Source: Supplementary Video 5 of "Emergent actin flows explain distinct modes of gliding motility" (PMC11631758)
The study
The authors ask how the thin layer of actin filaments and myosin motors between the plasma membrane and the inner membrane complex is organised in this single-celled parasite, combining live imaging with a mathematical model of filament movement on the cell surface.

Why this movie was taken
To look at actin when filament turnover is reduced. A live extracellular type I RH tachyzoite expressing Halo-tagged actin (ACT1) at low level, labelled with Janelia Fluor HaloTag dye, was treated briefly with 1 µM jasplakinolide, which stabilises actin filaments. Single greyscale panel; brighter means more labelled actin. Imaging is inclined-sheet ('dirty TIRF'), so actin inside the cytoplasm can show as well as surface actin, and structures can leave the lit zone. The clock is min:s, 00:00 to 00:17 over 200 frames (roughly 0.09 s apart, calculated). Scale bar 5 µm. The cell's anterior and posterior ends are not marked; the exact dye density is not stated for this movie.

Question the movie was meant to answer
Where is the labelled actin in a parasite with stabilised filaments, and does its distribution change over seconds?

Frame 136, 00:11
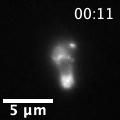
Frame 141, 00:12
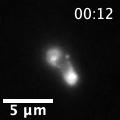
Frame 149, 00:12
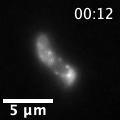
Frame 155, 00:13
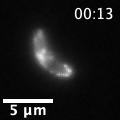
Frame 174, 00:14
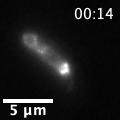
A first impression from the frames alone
The isolated actin spot beyond the smoother tip returns with an almost equal interval, each time with a foreshortened body. Seen: a compact ACT1 spot stands off the smoother tip at frames 136, 165 and 194, that is 29 and 29 frames apart (about 2.5 s each, calculated). Each time the visible body is short or blunt. This landmark is separate from the outward passages the summary timed at about 2.4-2.7 s, yet gives the same period. Inference, two readings: a long-lived bundle laps the cell about every 2.5 s and overshoots this pole once per lap; or the whole cell rocks with that period and rhythmically lights the tip. Both could hold if the passing bundle drives the rocking. A similar spot at frame 28 and a long straight-bodied interval from about frame 63 to 103 without one show that the rhythm is not constant. With only three events in the regular run, chance is possible.

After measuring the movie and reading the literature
Circling actin bundle swings past the cell tip
In one drug-treated parasite, a separate bright actin spot appeared off one end four times, and in three of the four it could be followed as the end of a bundle circling the cell, a movement the source paper already shows for this same cell.

Three tests the claim needs cannot be run: a membrane marker to report tilt, other treated cells, and myosin depletion. Those that could be run went partly against it. Spot onsets at frames 27, 134, 162 and 193 give gaps of 107, 28 and 31 frames, not an equal interval. The smooth-end signal has no significant repeat across the movie. Body length is shorter when the spot is present, but the difference is not significant without the last episode (p=0.30).

What is seen is still clear. In this single jasplakinolide-treated parasite, a bright actin spot stood apart from the smoother end in four episodes. Two of the three stills chosen by the first reader, 136 and 165, catch the spot rejoining the body; the third lies within a stay that lasts to the end of the movie. The body was short during the spot in three of four episodes; in the episode at 134 it shortened only afterwards. The outline lengthened just before the spot in two of four.

In three of four episodes the spot can be followed onto the flank and then out beyond the cap, so it is best read as the protruding end of a travelling bundle. The fourth stalls. Passages near frames 48-50 and 74-78 reached the smooth end without a detached spot, so the spot is an occasional view of the lap, not a reliable clock. Rocking alone would not carry a streak from pole to pole. Whether a passing bundle moves the cell is untested.

The source paper already contains this. All seven panels of Figure 3c match this movie at frames about 38 to 116, with the bundle leaving the cap at 0, 2.4 and 6.5 s. That shows both a 2.4 s lap and a slower one, and circling during the interval the reader thought quiet. Supplementary Figure S4B plots two periods in about 4.6-4.8 s for three cells. The text also notes that the bundle can leave the lit field. The older paper PMC3188518 describes jasplakinolide-induced apical projections without circling in the passages I read.

What is left is small. Once, just after the last panel of Figure 3c, the bundle descends and then re-ascends the same flank with its free end flipped. One event, seen in projection, does not separate a true reversal from a rolling cell or a path over the hidden face.

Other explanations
1. Whole-cell rocking alone lights a fixed actin-rich tip (10%). For: cap-to-spot path length 5.0-5.8 um is close to cap-to-tip length 4.7-5.3 um, so the spot may lie at the tip, not clearly beyond it; 3 of 4 spots coincide with a short body. Against: in 3 of 4 episodes the structure moves along the flank to the other pole; in episode 134 the spot is separate before the body shortens.
2. Bundle passage drives the rocking (cannot tell; about 40%). For: changes of axis and bend fall near some polar passages, roughly 30-45, 135-148, 173-176, 193 (not tested against chance). Against: smooth-end signal and length correlate best at zero lag and positively (r=0.48), and the spot-length association depends on the last episode.
3. The last spot is a bundle becoming fixed at one pole, as the authors describe for the apical end (25%). For: at least 8 nearly still frames. Against: the movie ends; which pole is apical is unmarked.
4. Chance regularity of the 28 and 31 gaps: cannot be excluded with two gaps, and 107 is against regularity.
5. Debris, duplicated frames or compression artefact (<2%): checks.

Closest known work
PMC11631758 (source; opened): nearest. Same cell, same bundle, same circling and lap time. Left over: only the detached look of the spot in 4 episodes and its insecure link to body length, plus one possible U-turn.
PMC3188518 (passages opened): jasplakinolide-induced apical actin projections; in stabilised-actin mutants, spirals and filaments from both poles. No circling in the passages read.
PMC10902351 (passages opened): in vitro filament turnover and jasplakinolide structures; no circling in the passages read.
PMC10412601 (abstract only): actin arrangement in Cryptosporidium by cryo-tomography.

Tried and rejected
Regular 29-frame spot period: rejected, and no significant smooth-end autocorrelation. Spot leads or lags shortening: peak at zero lag. Shortening at every spot: 3 of 4, not significant without the last episode. Lengthening before every spot: 2 of 4, which withdraws the general two-step statement in my first draft. Bundle always climbs the convex and descends the concave side: fails at 109-113 and apparently 182-184. The automatic spot follower lost the visible spot after frame 192, so the component analysis was used for it.

